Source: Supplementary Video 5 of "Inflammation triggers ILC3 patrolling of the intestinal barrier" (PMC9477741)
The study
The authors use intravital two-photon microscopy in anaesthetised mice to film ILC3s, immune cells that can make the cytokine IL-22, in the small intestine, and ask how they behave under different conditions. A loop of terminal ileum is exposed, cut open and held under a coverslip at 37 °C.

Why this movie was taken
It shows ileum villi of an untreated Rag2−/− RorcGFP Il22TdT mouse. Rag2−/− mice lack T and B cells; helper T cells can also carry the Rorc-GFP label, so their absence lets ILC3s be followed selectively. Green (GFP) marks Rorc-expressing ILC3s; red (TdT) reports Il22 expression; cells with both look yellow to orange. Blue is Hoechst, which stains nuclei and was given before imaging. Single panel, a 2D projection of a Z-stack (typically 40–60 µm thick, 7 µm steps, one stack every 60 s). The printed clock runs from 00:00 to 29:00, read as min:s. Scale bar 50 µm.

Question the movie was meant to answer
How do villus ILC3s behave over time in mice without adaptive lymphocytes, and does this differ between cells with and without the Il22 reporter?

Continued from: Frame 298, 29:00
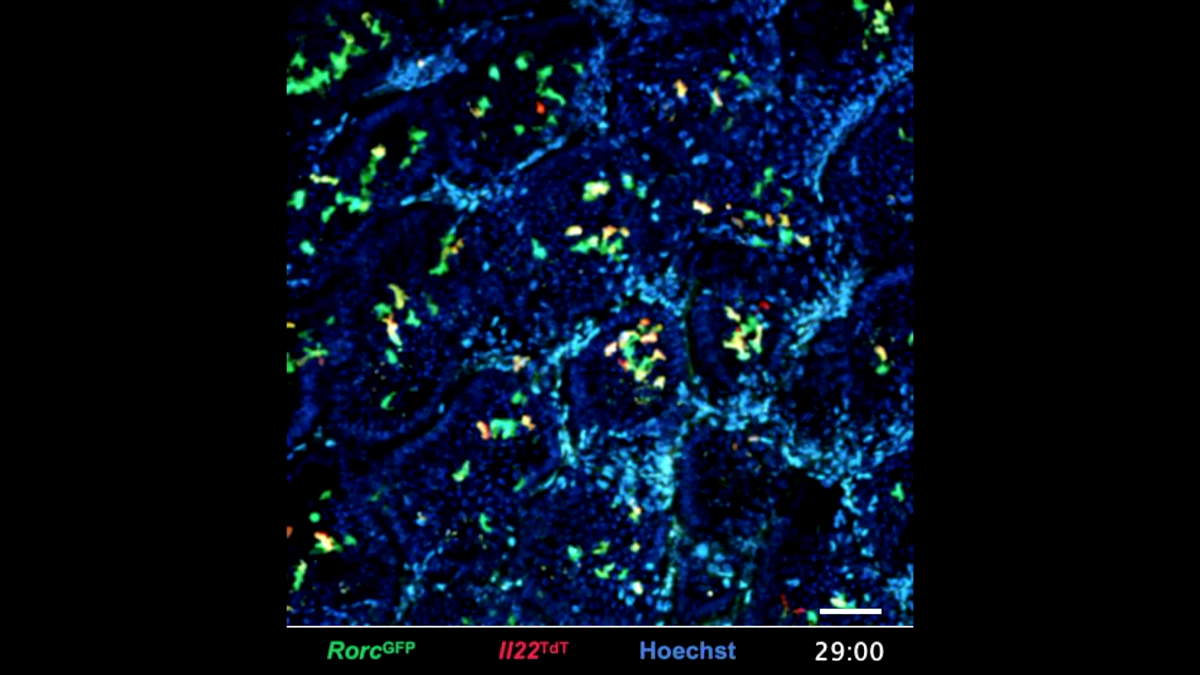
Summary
ILC3s in the villus core crawl, pause and regroup, and most appear to stay in their own villus. From other work, they read IL-23 and IL-1β from myeloid cells and answer with IL-22, and without CD4 T cells that response persists [PMC8836863]. Many already carry the Il22 reporter at 00:00. By 04:00 neighbouring cells have moved independently, which tissue drift (about 3 µm in all) cannot explain. Cells advance in bursts, at a median of about 4–5 µm per minute, and stretch and shorten as expected of amoeboid migration.

In the central villus, mostly double-positive cells part by 06:00, form a ring at 08:00, line up as a column by 17:00, split again by 23:00 and rejoin by 27:00. A TdT-bright cell near the top is about 60 µm from its start at 15:00 but 46–48 µm away at 29:00, having turned back partway. A rounded double-positive cell nearby does the reverse: it sits still until it extends a process at 22:00, then crawls about 11 µm between 24:00 and 29:00. The second run is a replay and adds detail, not a second sample.

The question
The movie answers this largely for this field. Many ILC3s are motile without T and B cells: 00:00, 15:00 and 29:00 show reshuffled cells, often within recognisable epithelial outlines. Il22 reporter status does not separate moving from stationary cells. Over short tracks of well-separated cells, GFP-only cells (126 tracks) and TdT-positive cells (48) move at median speeds of 4.5 and 4.3 µm per minute and cover about 9 and 8 µm net in three minutes, while stained nuclei shift about 0.8 µm per minute. Crowded cells could not be followed, tracks from one field are not independent, and projection hides movement in depth, so a small difference remains possible. TdT may also outlast Il22 transcription. This movie has no lymphocyte-sufficient mouse; in the companion movie of the same genotype given T cells, TdT-positive cells move at only about 2 µm per minute, which suggests that T cells restrain patrolling, though that is one movie against one.

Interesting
1. Reporter status differs between neighbourhoods: TdT marks about 60–70% of the labelled area in the central villus throughout, but 15% falling to about 6% in the upper-left group. The pattern is not fixed everywhere, since the upper-right group falls from about 60% to a third. Local microbial or myeloid signals may set Il22 expression while retention preserves it; cells changing depth could account for shifts. Pre-injection fields in two companion movies of this genotype show only about 5–10% TdT area, against 30–40% here, so this field may be unusually active or displayed differently. I am fairly confident of the pattern, not the cause. Map reporter fractions across many villi and mice at fixed settings, with myeloid cells labelled and with antibiotics or IL-23 blockade.

2. Some TdT-bright cells show little GFP, but not all for the same reason. Two weak ones gain GFP share as they brighten, so their low GFP probably came at least partly from lying deep. The traveller near the top stays low in GFP when bright and alone, so it could be an ILC3 with low Rorc or another Il22-expressing cell type; I am fairly confident its GFP is low. Sort TdT-positive, GFP-low cells for lineage markers and RNA, and fate-map Rorc.

3. Visible Hoechst-stained nuclei about double by 15:00, including bright ones between villi, then level off soon after 20:00. Many appear where the field was dark, alongside a small sideways shift, so tissue moving in depth is a leading explanation; dye uptake, epithelial shedding or stress from the preparation could add to it. Bright nuclei between villi also build up late in two companion movies, so the preparation may matter. I am confident of the increase, not of its meaning. Add a death dye and an epithelial reporter, and image fixed tissue at matched times.

